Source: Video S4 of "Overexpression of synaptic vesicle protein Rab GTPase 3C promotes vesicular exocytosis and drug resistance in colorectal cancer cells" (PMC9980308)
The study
The authors raise or lower the level of RAB3C, a small GTPase of membrane trafficking, in human colorectal cancer cell lines, and examine vesicles, released exosomes and drug response.

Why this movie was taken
It belongs to a knockdown set in DLD-1 cells: a control and two shRNAs against RAB3C. This one is shRAB3C-1. No cells are in view: the sample is extracellular vesicles from the cells' culture medium, suspended in particle-free PBS (1:100 dilution in the methods) and filmed by nanoparticle tracking analysis (NanoSight NS300, 488 nm laser, sCMOS camera). Particles are detected as moving spots of light; spot size is not true particle size. Single greyscale panel. The caption gives 10 s; the methods state 60 s captures at 30 frames per second, so the clip is probably an excerpt. No scale is given.

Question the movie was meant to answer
How many particles are in the vesicle sample from cells with reduced RAB3C, and how do they move, for comparison with the control?

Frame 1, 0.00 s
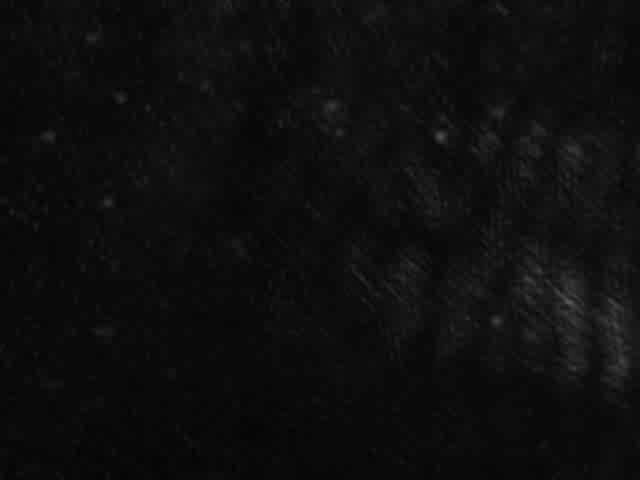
DLD-1 colorectal cancer cells shed membrane-bound vesicles into their medium, and what drifts here is that secreted output, diluted in PBS with no cells present. In other work, exosomes form as buds inside multivesicular endosomes and escape when those endosomes fuse with the plasma membrane, while larger vesicles pinch directly off the surface. Rab GTPases steer such traffic: in its GTP-bound state a Rab recruits effectors that move, tether and dock membranes, and the RAB3 family is best known for regulated exocytosis. Lowering RAB3C could therefore change how many vesicles leave the cell, but the direction has to come from comparison with the control. Once released, vesicles have no motor; solvent collisions jostle them, smaller ones diffusing faster, so tracking yields hydrodynamic size.

At this moment the suspension looks sparse, with roughly ten distinct, mostly faint particles scattered well apart, one or two brighter. Brightness reflects scattering, which depends on size, composition and focal depth, so the brighter ones may be larger vesicles, aggregates or simply better focused. Protein clumps or lipoproteins would scatter too. The streaked glow is probably stray laser scatter and could hide weak particles. A single frame shows no motion and cannot by itself reveal a knockdown effect.

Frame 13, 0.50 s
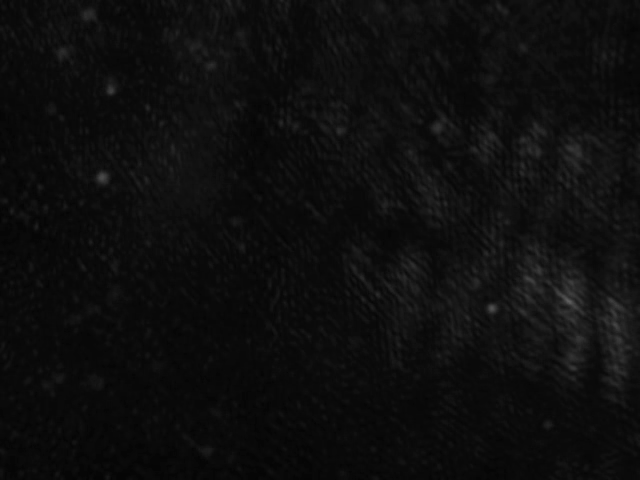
The vesicles are being carried by a slow bulk flow while solvent collisions jostle each one separately. The particles I can follow through this half second nearly all shift the same way, which Brownian motion alone would not produce. Their displacements still differ, some travelling two to three times as far as others, and their paths wobble. The flow probably comes from laser-driven convection or residual movement after loading; sizing has to subtract it, because only the random part reports hydrodynamic diameter.

Vesicles also wander through the thin illuminated layer: one strengthens, another fades, one dims and recovers, and several faint ones come into view. Brightness in a single frame is thus a poor guide to vesicle size, and turnover through the layer is not release or loss. The streaked glow stays put, supporting stray scatter, and a few fixed faint spots probably should not be counted as particles. Density remains sparse, but this does not show what RAB3C knockdown did.

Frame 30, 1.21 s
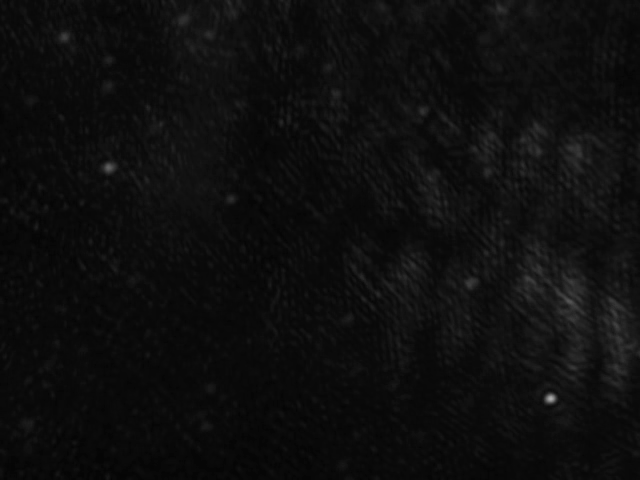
The vesicles are still riding the same bulk flow, with Brownian kicks making each path differ. Most that I can follow have shifted the same way as before, but unevenly: one near the stray glow also slid sideways, another held its place for about 0.3 s before moving on, and a third ended almost where it began. That last one has probably taken random steps that cancelled the drift, or lies in slower fluid; its small net shift does not make it large.

Light from single vesicles fluctuates within about a tenth of a second. One that was barely detectable brightened, dimmed, then became the brightest in view, while another vanished briefly and returned further along its path. Movement through the focal depth probably explains this; tumbling of an irregular aggregate or interference with stray laser light could add to it. Such gaps can break one vesicle's track in two. The suspension remains sparse, with no sustained change in number.

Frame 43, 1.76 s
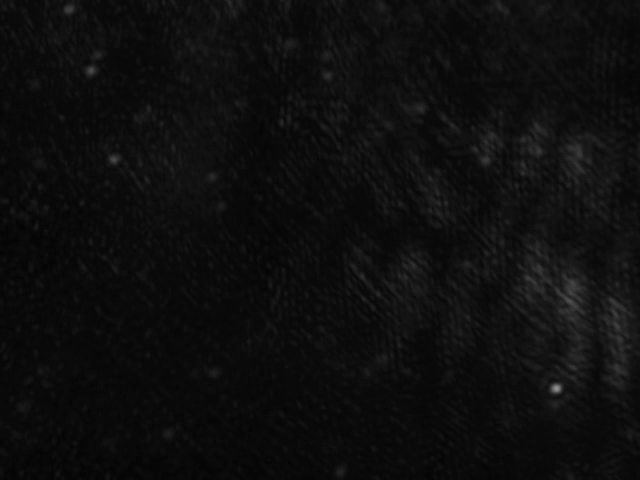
The shared flow still carries most of the vesicles the same way, but Brownian motion now shows most clearly in neighbours that part company. Of two faint ones close together, one follows the drift while the other moves mainly sideways, with almost no net progress along it. Different random steps could explain this, though fluid at another depth may also be moving differently. The sideways vesicle's larger displacement hints at faster diffusion and hence smaller size, but half a second is too short to tell.

Another pair draws together and then separates slightly, one partner brightening on the way. They do not stay locked together, so this is probably overlap in projection rather than aggregation, and a tracker could still confuse them.

Focal wandering continues: the brightest vesicle dims and recovers, while one near the stray glow vanishes, returns further along the drift, then is lost. Density remains sparse, which still says nothing about RAB3C without the control.

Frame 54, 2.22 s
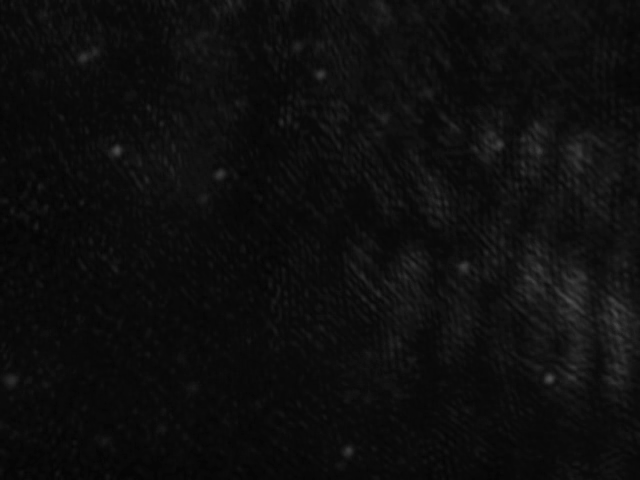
Over half a second, Brownian steps rival the bulk flow in these vesicles. Most still advance with the drift, and one leaves the field that way, but some advance two to three times further than others. One bright vesicle makes almost no headway, and a very faint one moves sideways and back against the flow over several frames. This last one could be a small, fast diffuser, or lie in fluid moving differently at another depth. Drift grows in proportion to time but random spread only as its square root, so longer tracks separate the two better.

Two neighbours come close enough to blur into one elongated spot, with one fading just beforehand. Overlap or an identity swap remains more likely than aggregation, since they were resolved moments earlier.

The brightest vesicle dims progressively while another emerges beside the stray glow, consistent with exchange through the focal layer. The suspension stays sparse, with no sustained rise or fall in number.

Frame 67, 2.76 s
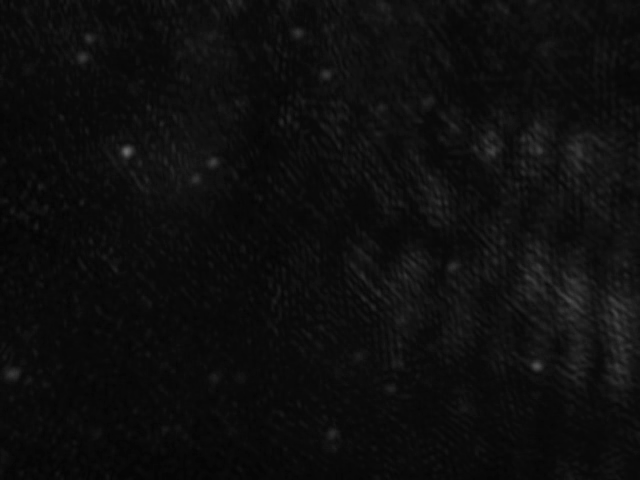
The two vesicles that had blurred into one elongated spot are separate again, so no lasting bond held them. They draw in further, stay unresolved for about a quarter of a second, then part as one moves ahead with the drift while the other hardly advances. This supports the earlier reading of overlap in projection over aggregation, though a tracker could have swapped their identities and a very brief contact cannot be excluded.

The shared flow has slowed to about a third of its early speed, and only about half of the vesicles now end clearly ahead with it, because Brownian steps can cancel so weak a drift. One bright vesicle first moves back against it, then recovers, ending level with its start but displaced sideways. Such a reversal within one track fits random kicks better than a steady counter-current.

Two other neighbours advance together, the trailing one gaining on its partner and brightening. The vesicle by the stray glow nearly vanishes, then returns further along the drift, while another briefly becomes the brightest and dims. Several faint ones appear, probably entering the focal layer. The suspension remains sparse, which alone says nothing about RAB3C.

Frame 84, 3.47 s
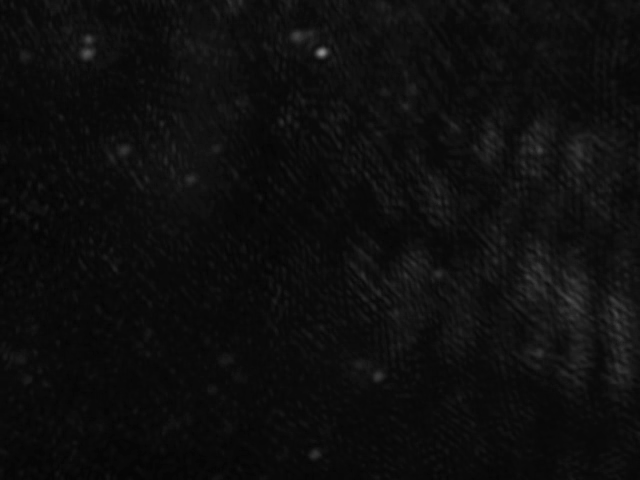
Brownian steps now outweigh the bulk flow in any single vesicle, but the flow has not gone. Averaged over the vesicles that can be followed it persists at roughly two-fifths of its early speed: 20 of 33 end further along the old drift direction and 7 end back against it, while several barely shift overall. A current left over from loading or convection that is dying away would look like this, and it becomes hard to see by following a few vesicles because random spread over 0.7 s is as large as the drift itself.

Near-zero net shift does not mean stillness. Two neighbours wander out and back, at first in opposite directions, which a shared current could not do. Another close pair first moves apart, then ends nearer than it began. Independent solvent collisions explain both, and these back-and-forth steps are what sizing relies on.

One vesicle abruptly becomes the brightest as two previously bright ones dim, and a faint neighbour emerges beside another, probably from focal movement. The suspension stays sparse.

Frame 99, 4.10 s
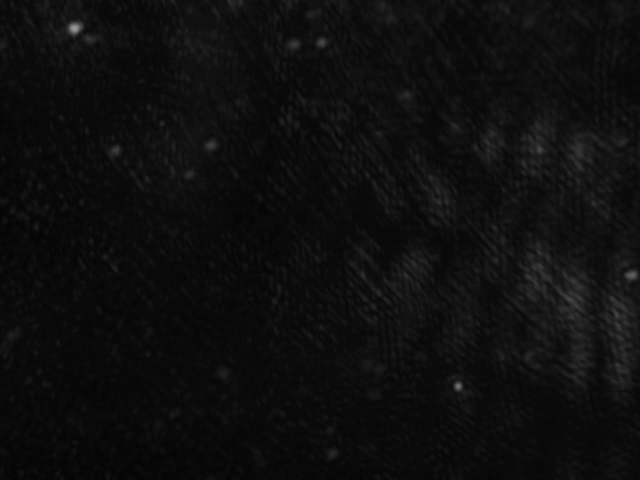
Brownian motion still dominates and a strong shared flow has not returned, but the vesicles together lean slowly to one side: of 36 that can be followed, 21 end farther from the glow's side and 7 nearer it. The residual current is probably weak and has turned from its first direction. It cannot explain single paths: one neighbouring pair steps in nearly opposite directions, and a vesicle low in the field wanders out and back before ending sideways of its start.

In a second pair, the brighter vesicle makes a longer run, overlapping its partner for about 0.3 s and then reappearing beyond it while the partner hardly shifts. They separate again, so projection remains likelier than binding, although their identities could have been exchanged. That sustained run could be random steps that happened to align, or slower residual flow at that depth.

Focal exchange sets brightness: in a loose trio, one vesicle brightens and dims as another peaks slightly later, with little displacement. One enters across the edge of the field near the glow, while another, previously distinct, fades away. A compact spot below the glow emerges and sharpens but barely moves; longer tracking is needed to tell a slow vesicle from a fixed spot. Density remains sparse.

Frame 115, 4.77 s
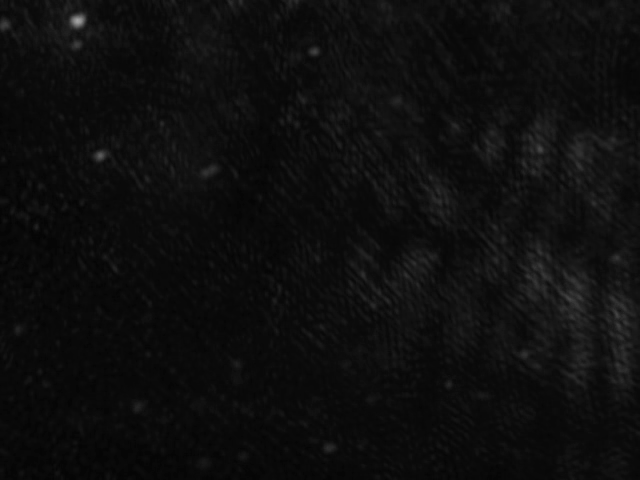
Brownian motion still sets each vesicle's path, while a slow sideways drift runs beneath it: over these 0.7 s, 22 of 34 vesicles end farther from the glow's side and only 6 nearer it, at about a third of the early flow's speed. In the loose trio, two members steadily close in until they form one elongated spot, while the third moves away and brightens. Earlier pairs that blurred came apart again, so overlap is the default reading, and only prolonged shared motion would suggest binding. The brightest vesicle and its faint neighbour do the opposite, separating as they change relative position.

The compact spot below the glow now looks like a real vesicle, not a fixed spot: it dims sharply, reappears, then creeps sideways and steps slightly back. Another emerges within the glow in about 0.1 s, flickers and weakens, probably through focal movement or interference with stray light. One of the bright pair near the top fades out, while a vesicle becomes visible at the far edge. Such exchange leaves the suspension sparse.

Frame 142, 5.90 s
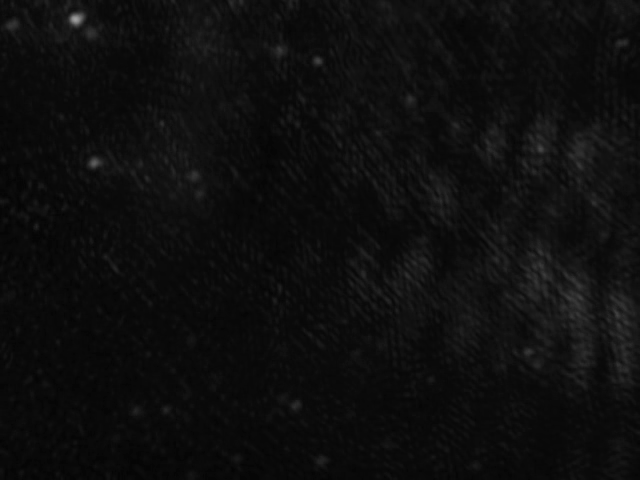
The vesicle pair that had blurred together stays in company for the whole 1.1 s, so it needs a second look. The two resolve, merge into one elongated spot about 0.6 s later, then separate again, shifting together while the line between them turns. That is the prolonged shared motion that could suggest tethering. Yet their spacing changes nearly twofold, and exosomes are typically 30 to 150 nm across, so direct contact would not normally leave two resolved spots. Shared local fluid motion or chance is likelier; a loose, flexible link remains possible.

Elsewhere Brownian motion persists with no preferred direction: the vesicles' net shifts divide almost evenly between opposite sides, so any residual drift is now too weak to show. The compact vesicle below the glow creeps sideways and fades, while one inside the glow wanders out and back. The brightest vesicle makes almost no net progress while its faint neighbour moves around it. Faint vesicles appear and others fade, leaving the suspension sparse.

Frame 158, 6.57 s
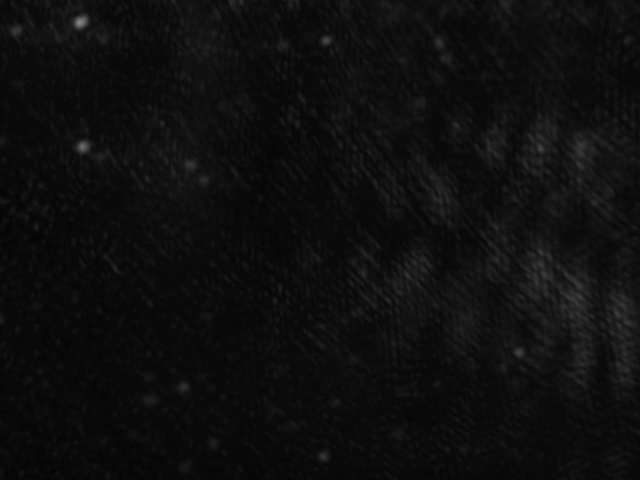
Brownian motion still dominates, with a weak common drift toward the upper edge beneath it: 22 of 36 vesicles end nearer that edge and 8 farther from it, at about a third of the early flow's speed. The brightest barely moves and its neighbours shift slightly the other way, as expected when random steps are as large as the drift. Slow convection probably continues and varies with time.

The persistent pair stays in company for another 0.7 s. Its members draw in to about two-thirds of their spacing, then spread out as the line between them turns, with both ending slightly nearer the upper edge. That changing gap argues against rigid binding, and the shared shift needs no tether because the fluid is moving that way; a loose link remains possible.

A faint companion emerges beside the bright vesicle to their left, and two vesicles strengthen near the upper edge while one low in the field fades. Another flashes sharply for about 0.1 s, probably crossing focus. This exchange leaves the suspension sparse.

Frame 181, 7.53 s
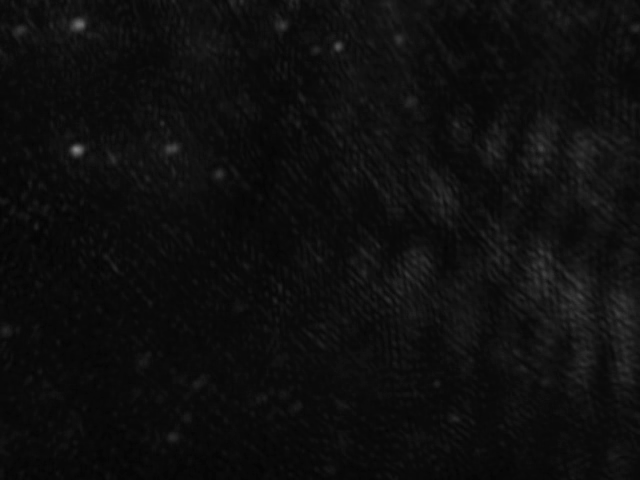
The long-lasting vesicle pair now parts, which argues strongly against a tether. Its members move in opposite directions along most of this second, the gap widening in nearly every step to about two and a half times its starting value. One heads toward the upper edge and the bright vesicle beside it, while the other moves away. A link would have to be long and very slack to permit this, so the earlier companionship was probably chance or shared local fluid motion.

Brownian motion dominates in the upper half of the field, where the two brightest vesicles wobble with little net shift. Low in the field several vesicles rise toward the upper edge, on average at nearly half the early flow's speed, so the fluid there is probably still moving. Focal exchange also continues. Near the upper edge, one vesicle brightens within about 0.2 s and another dims almost to nothing, then returns slightly displaced. The vesicle below the glow gradually fades from view, as does one low in the field. These losses probably reflect departure from focus, not vesicle breakdown. The suspension remains sparse.

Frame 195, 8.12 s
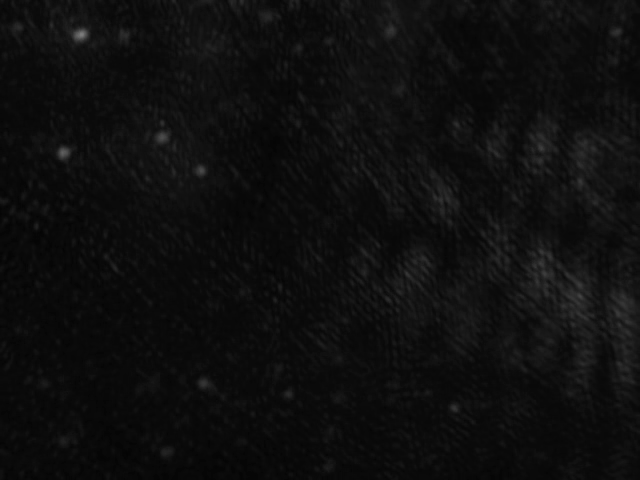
A shared sideways drift has returned beneath the vesicles' Brownian motion. Over these 0.6 s, 22 of 36 vesicles end farther from the glow's side and only 5 nearer it, at about half the early flow's speed; those near the upper edge follow it most clearly, while those near the lower edge are less consistent. The recently parted pair and the bright vesicle beside them shift this way too, but with different timing: one pair member jumps in the first 0.1 s and later turns toward the upper edge, the bright vesicle curves out and partly back, and the other pair member makes most of its shift in the last 0.3 s. Slow flow with independent random steps on top explains both the agreement and the scatter. The parted pair has kept its wide gap, which further weakens the tether idea.

Focal exchange continues. A small, sharp particle low in the field flares for about 0.1 s, then fades with little displacement. A nearby vesicle sharpens while barely moving, and one leaves at the field's edge as another moves inward from the opposite edge. These exchanges leave the suspension sparse.

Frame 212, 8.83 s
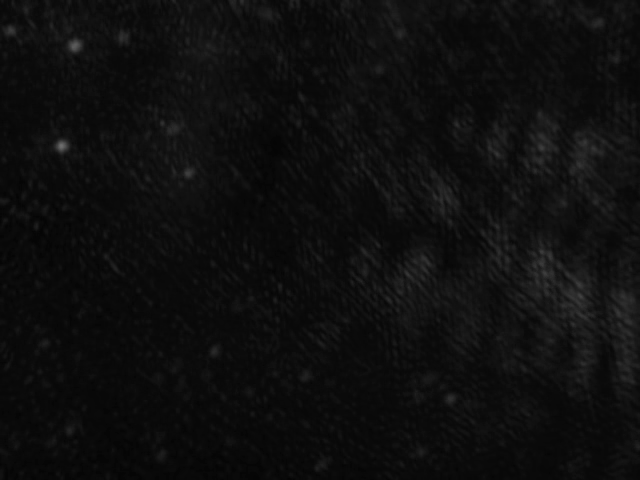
Brownian motion continues to dominate, and the pair that had parted closes in again. One partner slides toward the other in the first 0.25 s while the second wanders back the opposite way; their gap falls by about a third by midway, then partly reopens as they separate toward opposite edges. Returns like this are expected of free random walkers, so coming back together does not revive the tether idea.

Several vesicles low in the field end nearer the upper edge, but at different times: one hardly moves for 0.3 s, then makes a sustained run, while another shifts early and later steps partly back. Meanwhile the bright vesicle near the upper edge moves the opposite way, mainly in the last 0.25 s. Aligned random steps or weak local flow could explain the run; a field-wide current could not.

Two small spots near the upper edge flare and fade within about 0.2 s, and one pair member dims, probably through focal exchange. The suspension remains sparse.

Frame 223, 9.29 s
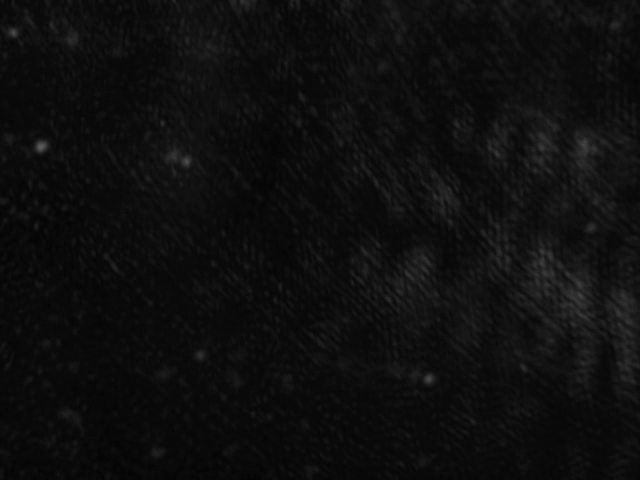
Brownian motion brings the once-parted vesicle pair close again. Little changes for the first 0.1 s, then the gap shrinks at nearly every step to about a third of its starting width, mostly because the partner nearer the upper edge moves toward the other. Such a sustained approach can arise from chance steps, and because the view is a projection, the two may still lie at different depths. Their earlier wide separation makes renewed tethering a poor explanation.

Several other vesicles, including the brightest and three or four low in the field, end farther from the glow, whereas two near the upper edge shift the opposite way. Weak local flow may contribute, but not one uniform current.

The brightest vesicle dims at about 9.1 s and recovers, a faint companion beside it emerges and fades, and a bright one near the upper edge weakens within 0.1 s and stays faint. Focal exchange probably explains these changes. The suspension remains sparse, and a RAB3C effect still requires the control.

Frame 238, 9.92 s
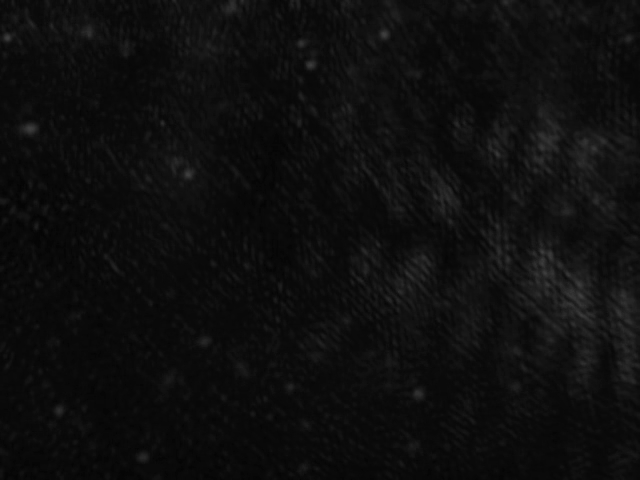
A weak sideways flow now seems to underlie the vesicles' Brownian motion. Most that I can follow, both near the upper edge and low in the field, end shifted away from the glow's side, adding to the previous interval's hint. Yet one near the upper edge moves the opposite way and vertical shifts differ, so any residual flow is probably slow or uneven.

The close pair separates, nearly merges by 9.6 s, then reopens as the line between them turns. This changing spacing again fits independent motion better than binding. The brightest vesicle rises early, then becomes elongated and dimmer, probably overlapping a faint neighbour.

Near the upper edge, two vesicles emerge, dim around 9.8 s and return, while one in the glow brightens, then nearly vanishes. Focal exchange probably explains both. Over these ten seconds the suspension has stayed sparse; whether RAB3C knockdown lowered or raised vesicle output requires calibrated counts from matched controls, normalised to cell number.

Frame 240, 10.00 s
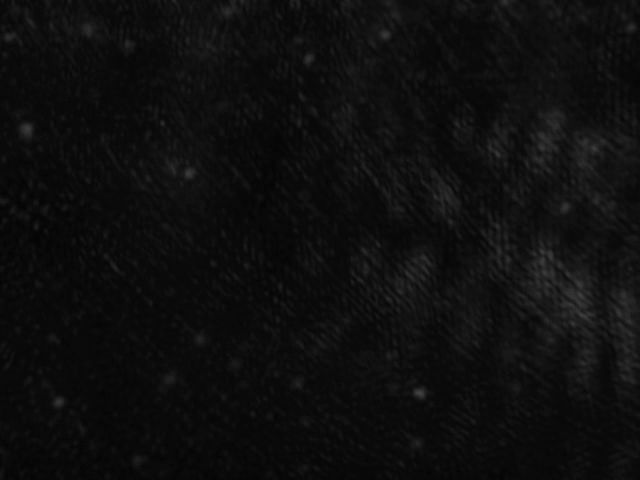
In these last 0.08 s the vesicles show mostly Brownian steps, and the weak sideways flow suggested before gets no clear support. Low in the field, one vesicle steps toward the glow's side, two others step away from it, and another moves almost straight toward the upper edge. Several shift that way, but the brightest and one near the lower edge go slightly the other way. Two frame steps are too few to separate slow drift from random motion.

The brightest vesicle is compact again by 9.96 s, with no neighbour resolved beside it, so the earlier overlap reading is less secure; motion during exposure or a focal change could also have stretched its image.

Inside the glow, a vesicle strengthens over both steps as one low in the field brightens, while a faint one near the upper edge and another near the lower edge fade, consistent with focal exchange. The suspension ends sparse, and the RAB3C comparison still needs the control.

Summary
DLD-1 cells release vesicles by fusing multivesicular endosomes with the plasma membrane or by budding from the surface, a traffic that Rab GTPases help to steer. This movie shows particles after release, when solvent collisions, fluid flow and focal depth govern what is seen. From the start a shared flow carried most particles, with Brownian steps superimposed. It decayed gradually, holding its speed to about 1.2 s and falling to roughly a third to two-fifths by 2.2–3.5 s. It never vanished completely: weak drifts of varying direction kept recurring beneath the random motion, sideways at 3.5–4.8, 7.5–8.1 and 8.8–9.9 s and toward the upper edge at 5.9–6.6 s, while between 4.8 and 5.9 s none could be detected.

Neighbours that blurred at 2.22 s had separated by 2.76 s, and a pair that kept company from 4.77 to 6.57 s had parted by 7.53 s, so overlap, chance or shared flow explains them better than binding. Particles kept brightening and fading, probably by crossing the focal layer. The suspension stayed sparse. Detectable particles rose by about a quarter over the clip, mostly faint ones, probably through exchange into the layer rather than new release.

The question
Partly. At one fixed brightness cut-off about 16 particles per frame are detected in the first half second, 16–19 through most of the middle and 20–22 near the end, with many near the detection limit; about five are bright, without a rise after the first two seconds. They move by shared flow plus Brownian motion early, then mainly by Brownian motion over a weak, changing drift. I saw no self-directed movement or lasting aggregation.

The study's control DLD-1 clip shows three to four times as many particles at the same cut-off, and the second knockdown (shRAB3C-2) about as few as this one, which points toward lower output after RAB3C knockdown. It does not establish it: the control clip has a brighter background with about twice the fluctuation, and doubling its cut-off to match brings the counts nearly level. Random spreading is similar in control and this clip and somewhat faster in shRAB3C-2, so size shows no consistent knockdown shift here. A firm answer needs several fields, the same dilution, illumination and detection threshold, and normalisation to cell number. Without a scale, concentration and size cannot be derived.

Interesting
1. A few particles stay much brighter than the rest, notably the one near the upper edge at 4.77 and 8.12 s, which is dim by 10.00 s. They could be larger surface-derived vesicles or aggregates among smaller exosomes. Confidence is low, because focus also changes brightness. Cryo-electron microscopy and single-vesicle labelling for CD63 and annexin A1 could test this.

2. One pair kept company for almost two seconds, then parted by 7.53 s and came close again by 9.29 s. A stable tether is unlikely (fairly confident); chance or local flow fits better, although weak, reversible contact remains possible. Two-colour labelled vesicles tracked in three dimensions, with dilution and protein-digestion controls, would distinguish these.

3. Many particles hover near the detection limit, and light-scattering tracking generally loses vesicles below about 50 nm (PMC11477862), so the smallest may be missed. If knockdown shifted vesicle size or brightness, counts could change without altered release. This is a guess; control and knockdown could be compared by electron microscopy and nano-flow cytometry, with detergent lysis to identify non-vesicular particles.

